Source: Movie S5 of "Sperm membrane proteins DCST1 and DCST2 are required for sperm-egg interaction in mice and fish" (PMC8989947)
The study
The authors make mice and zebrafish lacking DCST1 and/or DCST2, multi-pass membrane proteins made in the testis, and test what these proteins do in sperm during fertilization.

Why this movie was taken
It is the zebrafish sperm-egg binding assay. Wild-type eggs were activated in E3 medium, their outer coat (chorion) was removed by hand after about 10 min, and stained sperm were added under the microscope. Left panel: wild-type sperm; right panel: dcst2 knockout (dcst2-/-) sperm; the eggs are wild-type in both. Magenta is MitoTracker Deep Red, which labels the sperm; the grey image, apparently transmitted light, shows the egg. Imaged on an LSM800 with a 10x water-dipping objective focused on the egg plasma membrane (oolemma). The printed clock runs from 0 to 120 s over about 130 frames; whether 0 s is the exact moment of sperm addition is not stated. Scale bar 50 µm.

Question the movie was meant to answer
How do wild-type and dcst2 knockout sperm behave at the surface of a wild-type egg over about two minutes, and do they differ?

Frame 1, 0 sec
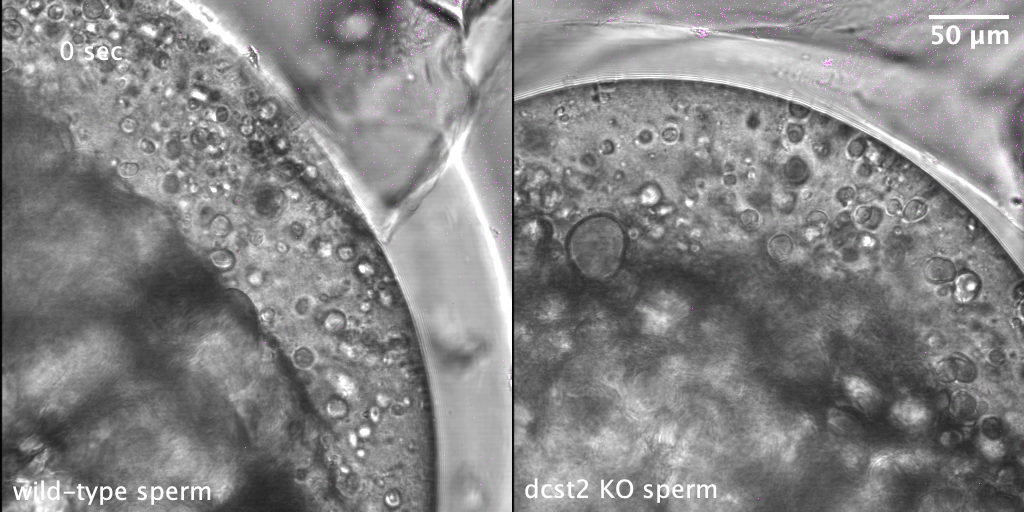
Each panel shows the edge of a wild-type zebrafish egg, bounded by the oolemma, the membrane that sperm must bind before they can fuse. Beneath it lies cytoplasm packed with round vesicles and globules, probably yolk globules and some remaining cortical alveoli, with optically dense yolk-rich material deeper in. Normally the chorion admits sperm only through one narrow channel, the micropyle. Zebrafish sperm have no acrosome, so they meet the oolemma without an acrosome reaction, and other work shows that the egg protein Bouncer is needed for them to bind. Fresh water switches on their swimming, which fades within minutes, so binding must happen quickly.

Removing the chorion opens the oolemma to sperm without the micropyle to guide them. Because both eggs are wild-type, a consistent difference in attachment would point to the sperm's loss of DCST2, provided similar numbers of motile sperm arrive.

At 0 s neither oolemma carries a clear MitoTracker-labelled sperm. The label, which accumulates in sperm mitochondria, appears only as sparse specks and a few small clusters in the surroundings outside the eggs; single-pixel specks may be detector noise. Binding has not visibly begun, so this is the baseline for both genotypes.

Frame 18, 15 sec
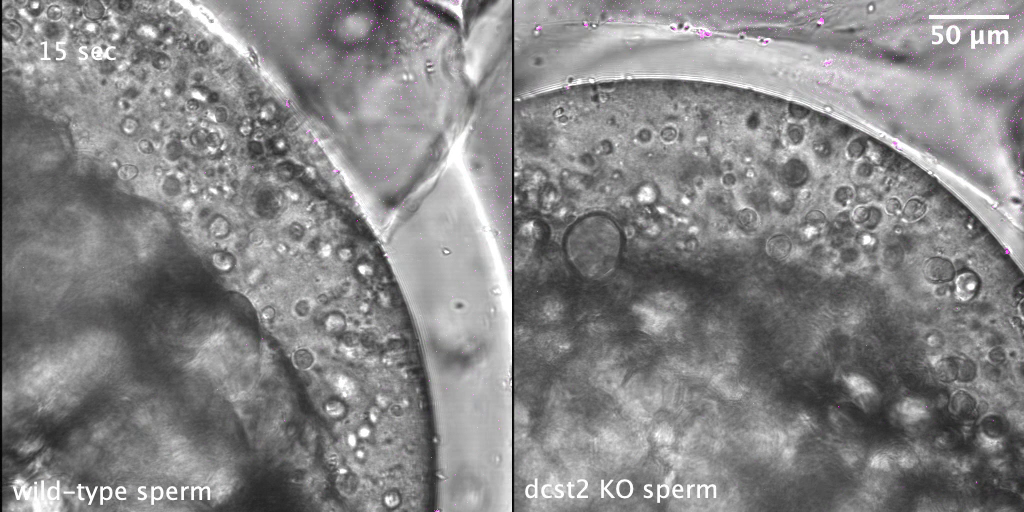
Wild-type sperm reach the oolemma almost at once. By about 3 s several small bodies line the upper egg margin, and much the same stretch stays lined up to 15 s. MitoTracker label there is faint at first, then marks about eight spots by 15 s, so some wild-type sperm may already be holding on. Lower on this egg, contact does not last: several sperm labelled at the margin at 13 s are no longer labelled there at 15 s, so they left or moved out of focus.

Knockout sperm become numerous only from about 10 s, then appear both at the oolemma and along a boundary outside the egg. They too can get as far as the egg. Their later arrival probably reflects how the sperm were delivered, so equal clock times do not mean equal exposure.

Contact is not the same as binding, which needs adhesion strong enough to resist the sperm's own swimming. With only seconds of knockout exposure, the genotypes cannot yet be compared; any defect should show in how long sperm stay.

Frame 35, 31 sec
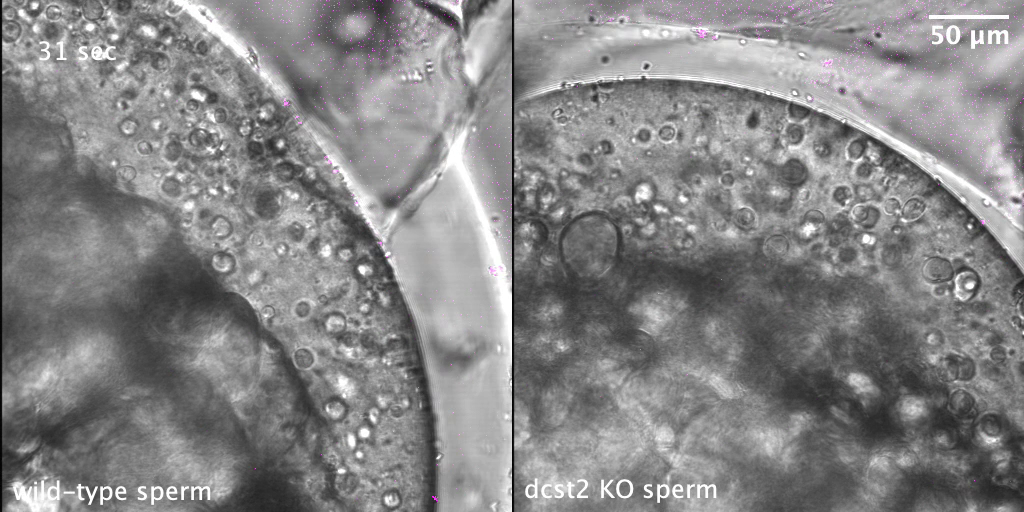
Wild-type sperm are now holding on to the oolemma. By 31 s MitoTracker label marks about a dozen spots along roughly 145 µm of upper egg margin, and the two strongest have stayed lit in place since 15 s. Such unbroken label makes continual replacement unlikely at those two; it fits adhesion strong enough to resist swimming. Other spots flicker, so their sperm may be loosely held or wagging in and out of the fluorescence plane.

Knockout sperm still reach the egg, but their label mostly appears at changing places along the oolemma, each for a second or two, and only one faint signal is evident at 31 s. That fits brief contacts without firm attachment, as expected if DCST2 helps sperm bind. The difference is not absolute: a few small bodies have gathered on one part of this egg's surface since about 14 s, carrying label at times, and are probably retained sperm. A faint wisp of material lay there before any sperm came, so debris may have snagged them. Fusion cannot be judged here.

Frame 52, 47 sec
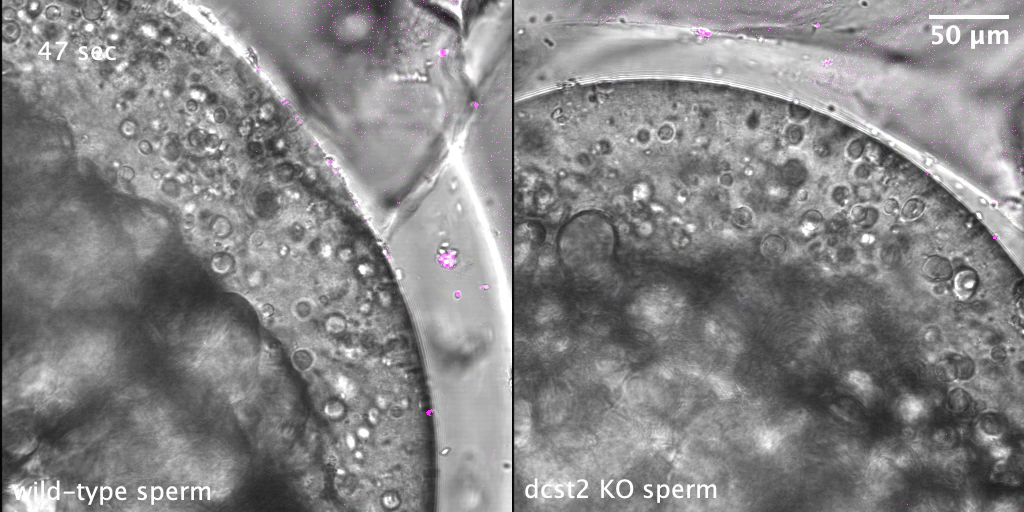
Wild-type sperm continue to hold on to the upper oolemma: MitoTracker label marks nearly the same dozen or so spots at 47 s as at 31 s, which strengthens the case for adhesion. Lower on this egg, several sperm probably touch in turn. Label jumps among sites there between 39 and 45 s, once by about 55 µm within a second, which one sperm gliding and settling would not readily produce. Nearby, an unlabelled body stays within a few micrometres of one site from about 38 to 47 s and may be a tethered sperm lying outside the fluorescence plane.

A clump of wild-type sperm comes into focus at 44 s and drifts closer to the egg by 47 s without touching it. The sperm are stuck to each other, so the clump says nothing about egg binding.

Knockout sperm still arrive, so lack of access does not explain their sparse attachment. Most contacts are brief and scattered. The exception is the group of retained bodies, where label flickers from about 34 to 39 s; that supports their being sperm, though whether the oolemma itself holds them is uncertain.

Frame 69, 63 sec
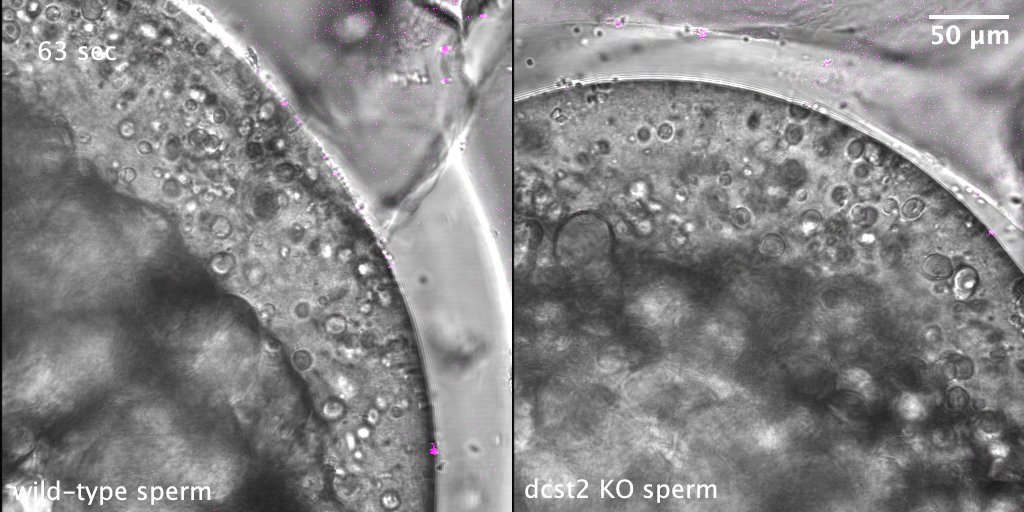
Wild-type sperm remain on the upper oolemma, and a few more join them. MitoTracker label marks most of the spots seen at 47 s, and two new ones light up at about 51 and 54 s and stay lit to 63 s. One of these is just past the strand, where the membrane faces open fluid. New sperm adding to a stable row fits adhesion, probably Bouncer-dependent.

Lower on this egg, contacts are less stable. Label appears at 53 s about 40 µm farther along the membrane, toward the strand, than at 47 s, then near a different site, about 70 µm away, from 60 to 63 s; several sperm touching in turn would explain this. The unlabelled body noticed there keeps its place until about 59 s, roughly 20 s in all, so some sperm may be held here too.

The wild-type clump loses label, loosens and leaves view by 60 s. Its cells stay visible after the label fades, probably because they left the fluorescence plane, so an unlabelled body can still be a sperm.

That matters for the knockout: small bodies persist on its egg, with label there only briefly around 50 to 57 s. Knockout label elsewhere on the oolemma is sparse and intermittent, suggesting weaker binding but not its complete absence.

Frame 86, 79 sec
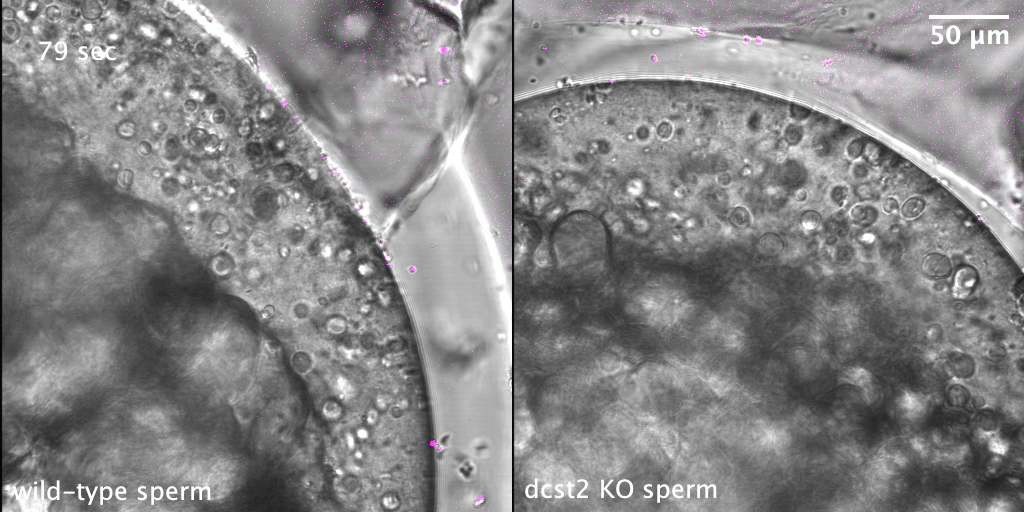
The wild-type oolemma keeps its sperm: MitoTracker label still marks nearly the same spots along the upper membrane at 79 s as at 63 s, several without a break. That favours firm adhesion over chance visits.

Lower on this egg, binding is harder to judge. The site labelled at 63 s loses its label by 66 s, unlabelled bodies remain at or near it, and label returns at 76 to 79 s within a few micrometres. One tethered sperm may be wagging in and out of the fluorescence plane, or newcomers may be touching the same place, where a loose group of sperm also arrives by 79 s.

Knockout sperm have ample access, with many bodies crowding the medium beside the egg from about 70 to 76 s, and contacts become more frequent. One sperm stays against the membrane beside the retained bodies for about 6 s, from 71 to 76 s, and label flickers among those bodies repeatedly, so they are very probably sperm. Yet no row builds up, and contacts elsewhere stay short. This strengthens the case for weak binding rather than failure to arrive, probably because the sperm surface lacks DCST2-dependent adhesion.

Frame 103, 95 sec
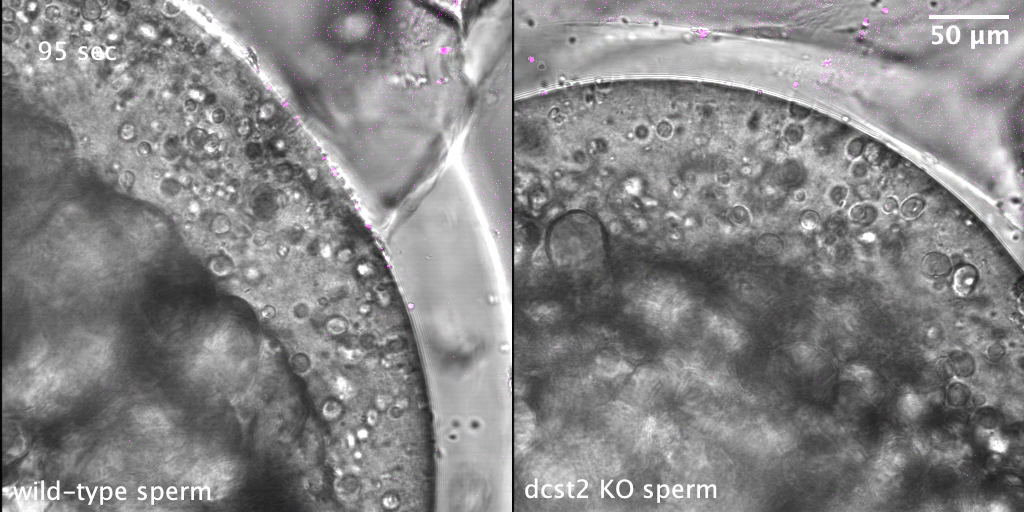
Wild-type sperm remain held on the upper oolemma in a row that is stable rather than spreading. MitoTracker label marks nearly the same spots at 95 s as at 79 s, including those near and just past the strand, the outermost of which has been lit for over 40 s. That one faces open fluid, so adhesion rather than confinement probably holds it. A single labelled sperm farther along at 95 s is a new arrival lying just off the membrane.

Lower still, contact slips. The label seen at 79 s moves about 25 µm along the membrane by 84 s while the neighbouring loose group travels the same way, and it is gone by 86 s. Fluid flow probably dragged weakly attached sperm along, so even wild-type contacts can fail. A few unlabelled bodies remain there at 95 s.

Knockout sperm keep arriving but still form no row. One contact on the oolemma lasts about 4 s, from 88 to 92 s, and at 94 to 95 s another sperm comes to rest on the membrane about 16 µm from the retained bodies. Those bodies persist with occasional label, so weak binding by a few knockout sperm remains possible.

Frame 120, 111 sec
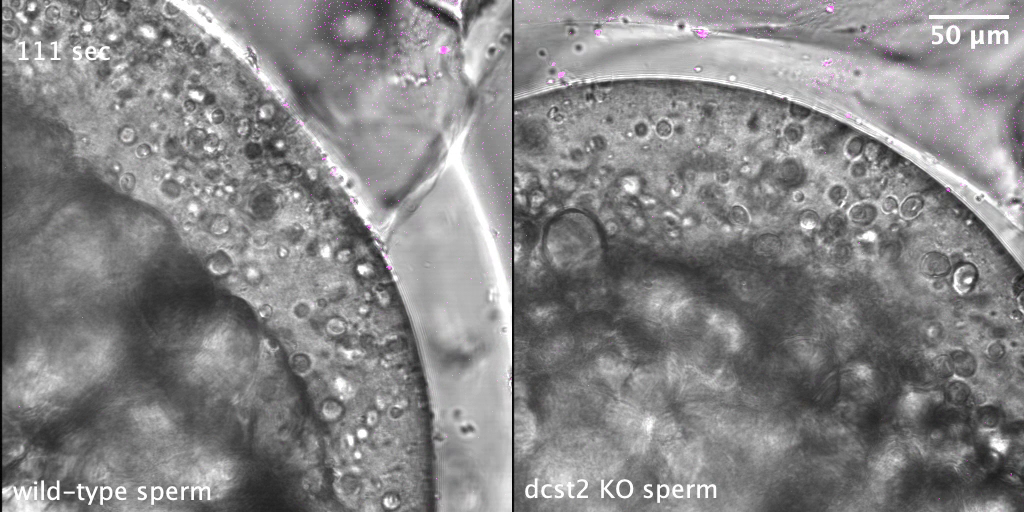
Wild-type sperm remain attached to the upper oolemma: MitoTracker label marks almost the same spots at 111 s as at 95 s, and the outermost spot past the strand has kept its place. The sperm just off the membrane at 95 s is gone, so not every arrival is kept.

Lower down, one labelled sperm touches the membrane from 102 to 105 s, slips several micrometres and loses its label. In the fluid nearby, what looks like another travels about 65 µm from 98 to 105 s, then reaches the egg margin by 107 s and shifts along it to 110 s. At roughly 10 µm/s it is far slower than freshly activated zebrafish sperm swim, so it may be drifting or losing motility, which would reduce the chance of new binding.

A knockout sperm makes one of its genotype's longest clear contacts here: label stays on one spot of the oolemma from 94 to 102 s, about 8 s, before it disappears. Others touch for a few seconds elsewhere, and one appears at the far flank at 111 s, but no lasting row forms. So knockout sperm can hold briefly, and what they seem to lack is lasting attachment.

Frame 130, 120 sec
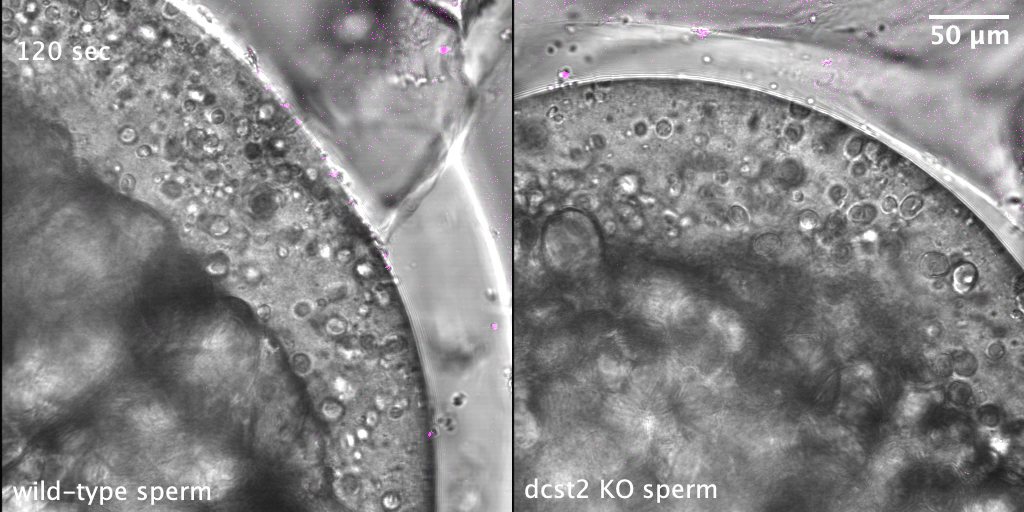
Wild-type sperm end the movie still held on the oolemma: MitoTracker label marks about a dozen spots on the same upper stretch at 120 s as at 111 s, and the two steadiest have stayed lit for over 100 s. Lower down, a sperm makes new contact by 117 s and is still there at 120 s, too briefly to call bound.

Knockout sperm come close to attaching beside their retained bodies. From about 112 s two labelled sperm hover within a few micrometres of the oolemma. One reaches the membrane by about 116 s and is still against it at 120 s; the other stays off it and ends several micrometres away, above the retained bodies. The flank contact seen at 111 s is gone by 112 s.

Knockout sperm therefore reach and touch the egg but form no lasting row, which fits a need for DCST2 in stable binding. Other work links Bouncer to a sperm Izumo1-Spaca6-Tmem81 complex, and zebrafish sperm lacking Spaca6 have less Dcst2 and also fail to bind [PMC8762341]; DCST2 may support such adhesion, but nothing here tests that. With one egg per genotype and unequal delivery, the strength of the defect remains uncertain, and fusion is not resolved.

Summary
Activated zebrafish sperm swim only briefly and have no acrosome, so they must quickly adhere to the egg's oolemma before they can fuse. In other work this requires the egg protein Bouncer. Removing the chorion opens a broad area of oolemma, so sperm need not find the micropyle.

At 0 s neither egg carries clearly labelled sperm. Wild-type sperm line the upper egg margin by about 3 s, and MitoTracker label marks several spots there by 15 s and about a dozen by 31 s. A few more join at about 51 to 54 s, and most of the row remains at 120 s; its two steadiest spots stay lit for over 100 s. Lower on this egg, labelled sperm mostly touch in turn or slip along the membrane, though unlabelled bodies linger, one for about 20 s.

Knockout sperm become numerous from about 10 s and crowd the fluid at about 70 to 76 s and again later. They touch the oolemma at scattered sites, mostly for a second or two and at the longest clear contact about 8 s (94 to 102 s), and never form a row. A small group of bodies, labelled at times, stays on one part of this egg from about 14 s.

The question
Partly answered. Both genotypes reach the egg, but wild-type sperm accumulate and stay at the oolemma, whereas knockout sperm mostly make sparse, short-lived contacts. The wild-type row at 31, 63, 95 and 120 s shows this best, against isolated knockout label at 31 and 63 s and single resting sperm near the retained bodies at 95 and 120 s. This supports a role for DCST2 in stable binding. The size of the defect is uncertain: there is one egg per genotype, delivery was unequal, label depends on focus, and the retained bodies on the knockout egg are probably sperm, though perhaps snagged on debris. In a closely related assay, sperm count as bound only after staying 2 min following a 90 s approach period [PMC8762341], longer than this movie. Fusion cannot be judged.

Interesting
Wild-type binding is patchy: the upper oolemma holds a row of sperm while most lower contacts are lost. Most of the row lies where the egg appears to sit close against its surroundings, perhaps the wall of the dish, so confinement may help retain sperm; but spots just past the strand, facing open fluid, also persist, one from 51 to 120 s. Uneven adhesion proteins are another possibility, since Bouncer is enriched at the micropyle [PMC10267171]. Confidence is moderate for the pattern, low for the cause. Imaging Bouncer on live, freely suspended eggs while counting arrivals and retention at each site would separate these.

Sperm also seem to stick away from the egg. One labelled site outside the wild-type egg appears at about 40 s and persists to 120 s, whereas label on the boundary outside the knockout egg is already there at 0 s, so that signal may be old debris. Nonspecific sticking is plausible, for instance to agarose, which coats the dish in the related assay [PMC8762341]; confidence is low. Bouncer-deficient eggs and inert surfaces would measure it.

Cytoplasm moves inside the knockout-panel egg: a large vesicle travels roughly 15 µm over 120 s, farther than inclusions nearer the surface (about 0.5 to 6 µm), while the surroundings hold still. This is probably activation-driven streaming, unrelated to sperm genotype, though slight egg rotation could contribute. Confidence is moderate. Particle tracking without sperm, with and without actomyosin inhibitors, would test it.

